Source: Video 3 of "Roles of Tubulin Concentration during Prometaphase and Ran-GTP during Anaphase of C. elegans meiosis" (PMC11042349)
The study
The authors film oocytes and meiotic embryos inside anaesthetised C. elegans to study how meiotic spindles form and work without centrosomes, including the behaviour of soluble tubulin and similar-sized proteins.

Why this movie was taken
To follow a tubulin-sized probe alongside the ER, starting from −1 oocytes (the most mature prophase-arrested oocytes), without nocodazole. According to the caption, green is GFP::GCN4-pLI, a tetrameric GFP of about 128 kD not expected to bind tubulin-specific sites; magenta is HALO::ER; red is mCherry::histone (chromosomes). Spinning disk confocal, single panel, 111 frames. Methods give 30 s between frames for such movies; no clock or scale bar is visible in the two frames seen.

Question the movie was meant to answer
How is the green probe distributed relative to the chromosomes and ER, and does this change over time?

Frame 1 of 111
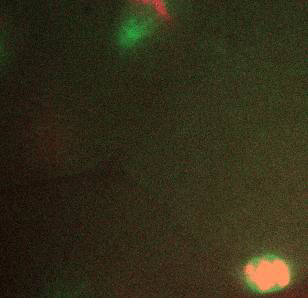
A C. elegans oocyte builds its meiotic spindle without centrosomes, so microtubules must assemble around the chromosomes themselves. In other work, ER sheets envelop the spindle through metaphase I and keep ER, yolk granules and mitochondria out of it (PMC12495482), which could leave more fluid volume for soluble tubulin. The probe here is almost certainly GFP::tubulin: in the paper's movie labelled GFP::GCN4-pLI, the tetramer fills the cytoplasm and is only slightly richer near chromosomes. The paper's files run one step ahead of their captions, so this is probably the movie of an embryo depleted of RAN-3, the activator of Ran, from anaphase I to anaphase II.

At this first moment, one cell's chromatin is condensed and gathered into a compact, lobed mass rather than separate bivalents in a large, clear nucleus, so this is not a resting −1 oocyte but probably a short meiotic spindle around metaphase or early anaphase. GFP is about three times as bright across the mass as in the cytoplasm and extends past it as a narrow shell, so microtubules probably run through as well as around the chromosomes. In the neighbouring cell, a compact GFP body lies beside a histone arc, probably a mitotic centrosome with its chromosomes in an older embryo. The cytoplasm carries only faint, diffuse GFP, and no ER is labelled here.

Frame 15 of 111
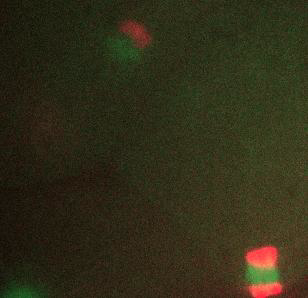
The cell enters anaphase: its clustered chromosomes split into two sets that move apart, most likely along a spindle that was already bipolar. The histone-labelled mass stays whole at first, opens gaps by about frame 6, and is two nearly separate plates by frame 8. Their separation then widens steadily to frame 15, about 3.5 min later at the stated 30 s interval. Meiosis I or II cannot be told from this.

GFP::tubulin leaves the chromosomes and collects in a band filling the space between the plates, with straight sides and almost no signal beyond their outer faces. That is the layout of central-spindle microtubules, which in other work on C. elegans meiosis persist between the chromosomes and probably push them apart as polar microtubules shorten. The probe also thins within the plates themselves, so microtubules around the chromosomes are probably being lost while central ones remain.

In the older neighbour, the histone arc curves around a GFP body that lies on its concave side, with no second plate beyond it. This is probably one half of a mitotic anaphase, with chromosomes drawn toward a centrosome. Its GFP falls by more than half after frame 6, from centrosome shrinkage or focal drift. Another GFP body, ring-shaped at frame 10 and without chromatin in view, appears in a third cell and is probably also a centrosome.

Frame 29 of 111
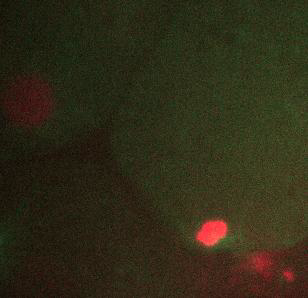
The spindle completes most of its elongation, then compacts around a narrowing bundle of central microtubules as one chromosome set reaches the cell edge. The histone plates separate until about frame 22, then gain less than a tenth more as the GFP::tubulin band between them narrows to about half its width at frame 16. By frame 27 the band is a thin, strongly tilted rod leading to the outer set at the cell edge. In other C. elegans meiotic studies, central-spindle microtubules bundle as a contractile ring constricts around them; no ring is labelled here, so constriction is a guess.

By frame 29 the retained chromosomes form a compact mass just inside the cell edge, with a faint GFP remnant that suggests midzone disassembly. The outer histone signal is dim and blurred beyond that edge. A focus shift at frame 28 accompanies this change, so neither midzone loss nor extrusion is confirmed. Small histone spots beyond the edge are probably sperm nuclei.

A round, evenly histone-labelled nucleus in the neighbouring older embryo sharpens abruptly at the same focus shift. It shows no GFP enrichment, as expected for an interphase nucleus that keeps tubulin out. The mitotic figure there fades gradually, possibly by moving out of focus.

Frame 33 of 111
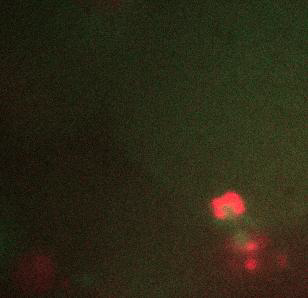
The outer chromosome set now lies in a polar body's position, but nothing shows that it has been cut off. As the plane drifts, the retained chromosomes blur and the outer set sharpens, by frame 32 forming a short histone plate just beyond the edge of the GFP-containing cytoplasm. The set may sit in a membrane bulge still open to the embryo; without a membrane marker this cannot be told. The two sets lie at different depths, so the dimming of the retained set is not chromatin loss.

When it is in focus again at frame 33, after the view shifts abruptly, the retained chromatin is a lobed cup opening toward the outer set. Chromosomes probably surround a hollow left by the central spindle. Faint GFP::tubulin occupies the hollow, and a weak patch sits beside the outer set, so midzone microtubules have thinned but not vanished. No new spindle shell has formed around the retained chromosomes. The smaller histone spots outside are probably sperm nuclei in or near the spermatheca.

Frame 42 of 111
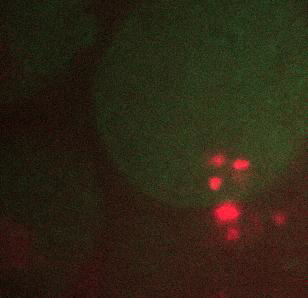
The embryo probably moves into prometaphase II. Its retained chromosomes separate into compact bodies instead of decondensing into a pronucleus. The cup resolves into two sharp histone bodies by frame 34, which spread gradually apart through frame 41; at frame 42 three distinct bodies and a faint possible fourth are seen, the extra ones probably revealed by a focus jump. This suggests that the earlier division was meiosis I, which makes an older polar body unlikely among the outer spots; they are more probably sperm nuclei.

Diffuse GFP::tubulin lies between the spreading chromosomes and is clearest at frame 41. It may mark a new acentrosomal spindle assembling, perhaps mixed with midzone remnants, or soluble tubulin concentrated there. Its absence at frame 42 coincides with the focus jump.

That plane shows the outer chromatin as a compact mass just beyond the smooth embryo edge. This fits a polar body, but also chromatin held in a bulge that has not been sealed off.

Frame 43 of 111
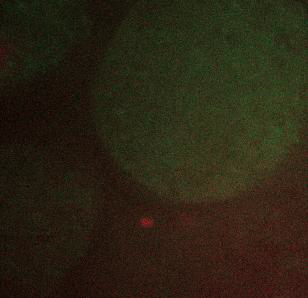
The embryo's meiotic state cannot be followed across this single step. The retained chromosomes and the large outer chromatin mass all disappear at once, in about 30 s at the stated interval. Chromatin could not be dismantled or carried away that fast, so the focal plane has almost certainly jumped to another depth, past the chromosomes of the probable prometaphase II embryo. The embryo's smooth, rounded outline and faint GFP persist, which suggests the same cell at a different level.

This plane samples cytoplasm away from the chromosomes. GFP::tubulin there is diffuse, with no rod, shell or distinct patch, consistent with a soluble, mostly unpolymerised pool that is concentrated only near the spindle.

Outside the embryo lie one small, compact histone spot and a fainter one. They could be sperm nuclei, but they cannot be matched to the earlier spots.

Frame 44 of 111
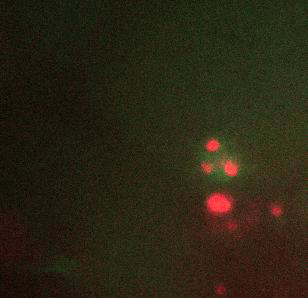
The embryo is still probably in prometaphase II, with its chromosomes apart and a GFP::tubulin-rich zone around them. Three retained histone bodies and a blurred fourth reappear just inside the cell edge, beside the compact outer mass, so their loss at frame 43 was a focal excursion. Six chromosomes are expected in normal meiosis II, so others probably overlap or lie at other depths.

GFP now fills the gaps between these bodies and forms a soft halo slightly beyond them, strongest on the side facing the outer chromatin. Its absence at frame 42 was therefore probably focal too. The cloud has no clear poles or straight-sided bundles, so it could be an early acentrosomal spindle, soluble tubulin concentrated around the chromosomes by exclusion of organelles, or both.

The outer chromatin has no comparable GFP halo, so enrichment does not simply follow chromatin; it probably depends on the retained set's cytoplasmic surroundings, which the outer set does not yet share.

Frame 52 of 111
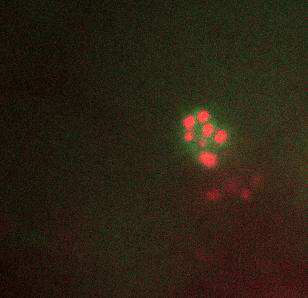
The outer chromosome set meets the GFP::tubulin-rich zone of the prometaphase II embryo, so it was probably never sealed into a polar body. A clear gap separates them through frame 48; between frames 48 and 51 the set's distance from the centre of the zone falls by more than 40%, and at frame 52 it touches the zone beside the other chromosomes. Its smaller profile is probably a different optical section rather than compaction, and overlap in projection remains possible.

The retained chromosomes are enclosed in this shared zone but not yet aligned. At frame 52 about six separate histone bodies lie inside the cell edge besides the outer set. That matches the six sister-chromatid pairs expected in meiosis II and strengthens the reading that the earlier division was meiosis I. Their sudden appearance reflects a focal change, since only three or four were in view before.

The zone grows from a patchy cloud to a rounded region about two-thirds larger between frames 44 and 51, although shifting focus may add to this. Much of it contains no in-focus chromosomes, and it shows no fibres or poles. It is probably soluble tubulin plus short, unorganised microtubules gathering before bipolarity.

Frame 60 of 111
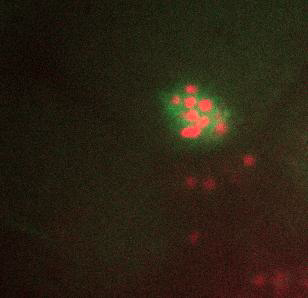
The embryo is still probably in prometaphase II, and its GFP::tubulin-rich zone has grown by about 40% in area around unaligned chromosomes during 4 min at the stated interval. As the plane drifts through frame 59, most histone bodies blur or vanish and a broad, fairly even GFP domain appears beside the rest. Tubulin therefore fills a volume beyond the chromosome surfaces. At frame 60 focus jumps back and chromosomes lie scattered through it, with no plate. GFP is uneven and tapers at one edge, perhaps an early pole, but no bipolar spindle is resolved. Soluble tubulin with short microtubules would fit.

The chromatin that had lain outside the embryo's edge now appears as an elongated mass touching neighbouring chromosomes inside the GFP zone, with about ten bodies visible in all. More than the six chromosomes of a normal meiosis II are present, so extrusion has probably failed or reversed; overlap in projection is less likely.

The several compact histone spots outside are probably sperm nuclei.

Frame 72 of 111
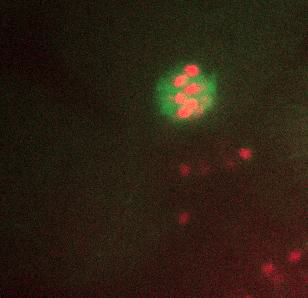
The embryo's chromosomes are congressing, and the GFP::tubulin zone is becoming a spindle-like body, probably in late prometaphase approaching metaphase II. Around frames 61 to 65 ten to twelve histone bodies are scattered through the zone; by frame 72 most in view form a ragged band across its middle, with GFP on both sides. This takes about 4 min at the stated interval, though focal drift probably hides some bodies. Motors and growing microtubules probably move the chromosomes inward. The zone keeps nearly the same area but becomes brighter, rounder and more sharply bounded, as if microtubules were organising within a fixed volume. No fibres or focused poles are resolved, and a bipolar spindle is only implied by the band.

The elongated mass partly resolves into separate bodies inside the GFP zone by frame 64. With about twice the six chromosomes expected, both anaphase sets probably share one spindle, as the study's caption reports for RAN-3-depleted embryos. Prematurely separated sister chromatids could also raise the count.

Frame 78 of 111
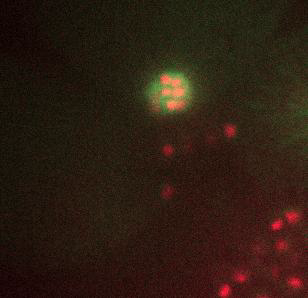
The spindle compacts while its chromosomes appear to leave the simple band, which is most easily explained by the spindle shortening and turning to show its chromosome plate more face-on. The GFP::tubulin domain loses about a fifth of its area through frame 77, over about 2.5 min at the stated interval, and grows brighter, so microtubules are probably packing more densely. Meanwhile histone bodies come into view on both sides of the band until ten or so fill the domain in rough rows. In other C. elegans meiotic work, spindles shorten and rotate as they approach anaphase. Loss of alignment, or simply a new optical section, could look similar, and no two sets are moving apart.

At frame 78 only about six bodies remain sharp in a smaller, softer-edged GFP domain, while a blurred one lies to the side. That sudden step is probably largely focal, not chromosome loss. The ten or so bodies still favour both anaphase sets sharing one spindle. GFP hugs the chromosomes without resolved fibres.

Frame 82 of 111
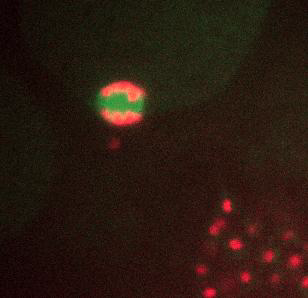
The embryo now holds an anaphase spindle, probably of meiosis II. Two broad histone arcs face each other across a GFP::tubulin band, one at the embryo's edge and the other deeper inside, an arrangement that could place one set for expulsion. If the earlier ragged band marked the spindle's equator, its axis has turned by roughly 60 degrees and now points across the edge, which fits rotation before anaphase.

Anaphase onset itself was missed. Separate chromosomes blur from frame 78 to 80, focus is lost at 81, and the figure appears fully formed at 82. One minute at the stated interval is short for alignment and separation, so a focus jump or a gap in recording probably contributes. The same region of sperm nuclei lies outside the embryo before and after, so another embryo is less likely. The ten or so bodies have probably become bipolar after all, and the large arcs would suit a spindle with extra chromosomes, but they cannot be counted.

GFP is straight-sided between the sets and nearly absent beyond their outer faces, as in the first anaphase. This is again the layout of central-spindle microtubules.

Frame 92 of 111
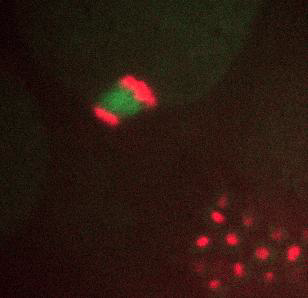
The spindle is in anaphase B-like elongation, its central region probably pushing the two chromosome sets apart. Their separation grows by roughly 40% over about 5 min at the stated interval, and the broad histone arcs narrow into flatter plates.

The GFP::tubulin overlapping the chromosomes at frame 82 is largely gone by about frame 87, leaving signal between the sets. As that region lengthens it narrows by about a third and becomes dimmer and softer-edged. Microtubules around the chromosomes are probably being lost while overlapping central ones slide and spread; bleaching or focal drift could add to the dimming.

The spindle also turns progressively, by about 45 degrees in all, while the nearby probable sperm nuclei shift only slightly. This suggests it rotates within the embryo. The outer set stays at or just past the embryo's visible edge, but the GFP has not narrowed into a rod, and no pinching-off is visible. The outer plate looks smaller at frame 92, more likely from tilt or focus than from chromatin loss.

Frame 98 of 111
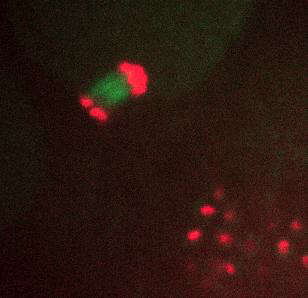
The spindle is still elongating in late anaphase. The distance between its two chromosome sets grows by about another quarter over roughly 3 min at the stated interval, while the spindle's axis now barely turns. Central microtubules are probably still sliding or growing to push the sets apart. The inner set thickens from a curved plate into a compact, lobed mass, so its chromosomes are probably clustering, although tilt could contribute.

The outer set dims and blurs from frame 93 to 96, then returns as two sharp bodies by frame 98. Chromatin would not vanish and recover that way, so a focal shift is likely; whether the gap between the bodies is real or reflects the optical section is unclear. By frame 98 this set lies beyond the smooth outline of the embryo, as if in a bulge, a polar body's position that does not by itself show separation.

GFP::tubulin keeps abutting the inner set but leaves a dim gap before the outer one, so microtubules may be retreating first from the outer chromosomes. The band tapers only slightly and has not become a rod, so there is no clear sign yet of ring constriction.

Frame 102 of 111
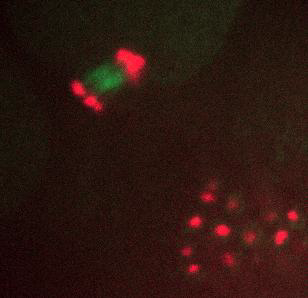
The anaphase spindle is slowing: its chromosome sets separate by only another tenth or less over about 2 min at the stated interval, close to what tilt could produce. Its axis holds steady. GFP::tubulin stays in the middle without lengthening much, and by frame 102 it has partly drawn away from the inner set, as it already had from the outer one. Microtubules are probably being lost near both sets while the central overlap persists.

The outer set keeps two bodies and the gap between them in every frame, so the gap is unlikely to be a momentary focus effect; the chromosomes may form a ring cut in section. The inner mass becomes wedge-shaped as one side blurs, probably by tilting out of focus.

The first anaphase's GFP had become a rod about 10 min after its plates formed. This band, roughly as old, is still about half again as wide, so ring constriction may be late or failing. The first rod did not lead to lasting extrusion either, so a rod alone would not prove success.

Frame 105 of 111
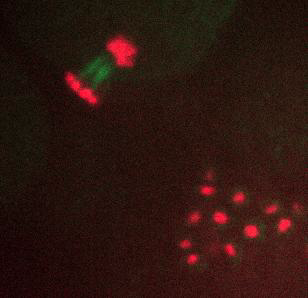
The anaphase spindle has stopped elongating, and its central region is narrowing and probably bundling. The chromosome sets stay the same distance apart over about 1.5 min at the stated interval. The GFP::tubulin between them changes from a smooth, broad zone at frames 102 and 103 to one about 15% narrower and dimmer by frame 105, with two streaks running along the spindle axis and a dimmer lane between them. These are probably microtubule bundles, or the walls of a hollow central spindle cut in section, and are the clearest fibre-like structure since the first anaphase's rod. The cytoplasmic signal hardly changes meanwhile, so the dimming probably includes microtubule loss or a focal shift rather than bleaching alone.

Narrowing could mark the start of ring constriction, but a better-focused plane would also sharpen the streaks, and no rod has formed.

The gap in the outer set nearly closes, leaving an almost continuous plate, so my suggestion of a ring of chromosomes is weaker and tilt or focus now seems likelier. The inner set remains a compact, lobed mass without visible decondensation.

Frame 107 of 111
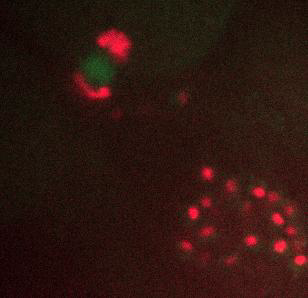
The spindle is still in late anaphase, with no sign of completed extrusion. The chromosome sets stay about as far apart as before, so elongation has not resumed. The inner set and the GFP::tubulin streaks dim at frame 106. By frame 107 a different pattern of more than a dozen compact sperm-like nuclei fills the neighbouring region, probably in the spermatheca. Nuclei could hardly rearrange so completely in 30 s, so the focal plane has jumped, and the spindle's apparent turn may be partly due to this.

At this depth the outer histone plate curves like a shallow bowl around the GFP, and the inner mass is notched toward it. The chromosomes probably wrap around the ends of the central spindle, which revives the idea of a ring or cup. The GFP is broad, rounded and smooth, without streaks, so the central spindle is thicker or blurrier in this section. Because the plane differs, this neither confirms nor cancels the narrowing seen up to frame 105. The confined signal still marks the central spindle, though no bundles are resolved.

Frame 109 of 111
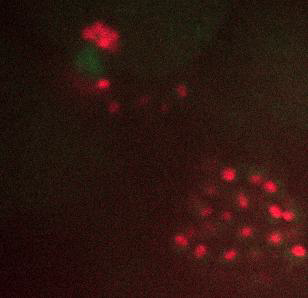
The spindle stays in late anaphase, its chromosome sets about as far apart as before, and the changes come mostly from the plane drifting to another depth. By frame 108 most of the outer plate has faded to a haze, leaving one sharp histone body. Small histone spots nearby and many sperm-like nuclei change sharpness in the same step, so the plate has probably tilted out of focus rather than lost chromatin.

The inner set now shows lobes around a slightly darker centre. Its chromosomes may be packed around a hollow, or individual ones may simply be better resolved. They remain condensed, with no smooth, rounded pronucleus.

GFP::tubulin between the sets dims and no longer touches the inner chromatin clearly. The central spindle may be starting to disassemble, but the drift could explain this too. The signal shows no streaks or rod, so nothing here supports ring constriction or completed extrusion.

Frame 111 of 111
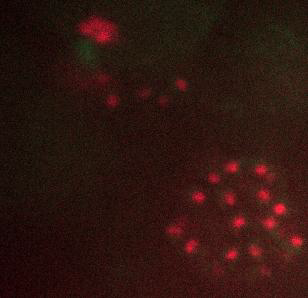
The embryo ends the movie still in late anaphase, its two chromosome sets as far apart as before, with neither a finished polar body nor a pronucleus in view. Over about 1 min at the stated interval, the GFP::tubulin between the sets shrinks and dims, as expected if the central spindle is disassembling. However, the inner set loses its lobed detail and the last sharp body of the outer plate blurs, while nearby sperm-like nuclei sharpen, so a drifting focal plane probably accounts for much of this. GFP lies against the inner chromatin again at frame 110, so the separation I noted at frame 109 was probably focal too.

The sperm-like nuclei change neighbours and sharpness, through focal drift and perhaps some movement of the sperm. A short row of them beside the spindle resembles the row that lay beside the embryo before the second anaphase, which supports a single embryo throughout.

Across both anaphases, GFP stays confined between the chromosome sets, as expected for central-spindle microtubules and not for a freely diffusing tetramer. With no labelled ER, the movie cannot test how tubulin relates to that organelle.

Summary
C. elegans oocytes segregate chromosomes on spindles built without centrosomes. Times assume 30 s per frame. The probe is almost certainly GFP::tubulin, probably in a RAN-3-depleted embryo. Initially one compact chromosome cluster is filled and surrounded by GFP. It splits into two plates by 3.5 min (frame 8) and elongates until about 10.5 min, while GFP fills the space between the sets, then thins to a rod by 13 min. This is probably anaphase I. The outer set lies just beyond the embryo's edge but is not shown to be cut off. The inner chromosomes separate into individual bodies from about 17 min rather than forming a pronucleus, and a GFP-rich zone grows around them. The outer set meets this zone at about 25 min (frames 48–52), and by 31 min ten to twelve bodies share it, so extrusion probably failed. They form a ragged band by 35.5 min; the spindle then shortens and turns. A second anaphase figure appears at 40.5 min, its onset missed, elongates until about 50 min and stalls. The movie ends at 55 min without a confirmed polar body or pronucleus. Focal jumps interrupt the record, but the surrounding sperm nuclei suggest one embryo throughout. An older neighbour shows a probable mitotic figure with centrosomes.

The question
Not for the tetramer or the ER, because this is very probably another video. The paper's file labelled GFP::GCN4-pLI with HALO::ER is the next one in order, and the tetramer there is spread through the cytoplasm with only slight enrichment near chromosomes. Shifting the captions by one makes this the RAN-3-depleted movie, anaphase I through anaphase II, whose caption says that one anaphase I set merges into the metaphase II spindle; that is what is seen. The movie does show how GFP::tubulin relates to chromosomes. It fills and surrounds the cluster at the start (frame 1), lies between the separating sets (frames 8–27, 82–111), and fills a rounded zone around unaligned chromosomes (frames 44–78, clear at 72), with faint diffuse signal elsewhere (frame 43). The distribution therefore changes with meiotic stage. The rod near frame 27 and the axial streaks at frame 105 show microtubules; the early rounded zone cannot separate soluble tubulin from short microtubules.

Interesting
1. Ten to twelve chromosome bodies share the second spindle, where six are expected, and the outer set closes its gap to the spindle between frames 48 and 52. The first polar body probably failed to separate, as the caption for RAN-3 depletion describes; early parting of sister chromatids could add to the count. Confidence is fairly high for failure, low for how it happened. A membrane marker and z-stacks would test it.

2. The GFP rod formed in the first anaphase although extrusion did not last. The contractile ring may have squeezed the central spindle and then regressed, as polar body rings do in cls-2 mutants (PMC7571700), or bundling may not need completed constriction. Confidence is low to moderate. Filming labelled myosin with tubulin and membrane would distinguish these.

3. The second anaphase GFP band narrows only gradually and is still about half again as wide as the first rod 10 min after its plates appear, with brief axial streaks at frame 105. In the study's control meiosis I, the central spindle ends as a compact, bright ball. A spindle carrying extra chromosomes may be too wide to constrict, or narrowing may only be delayed. Confidence is low because focus drifts. Z-stacks comparing central-spindle width in one-set and two-set embryos, with a ring marker, would test this.

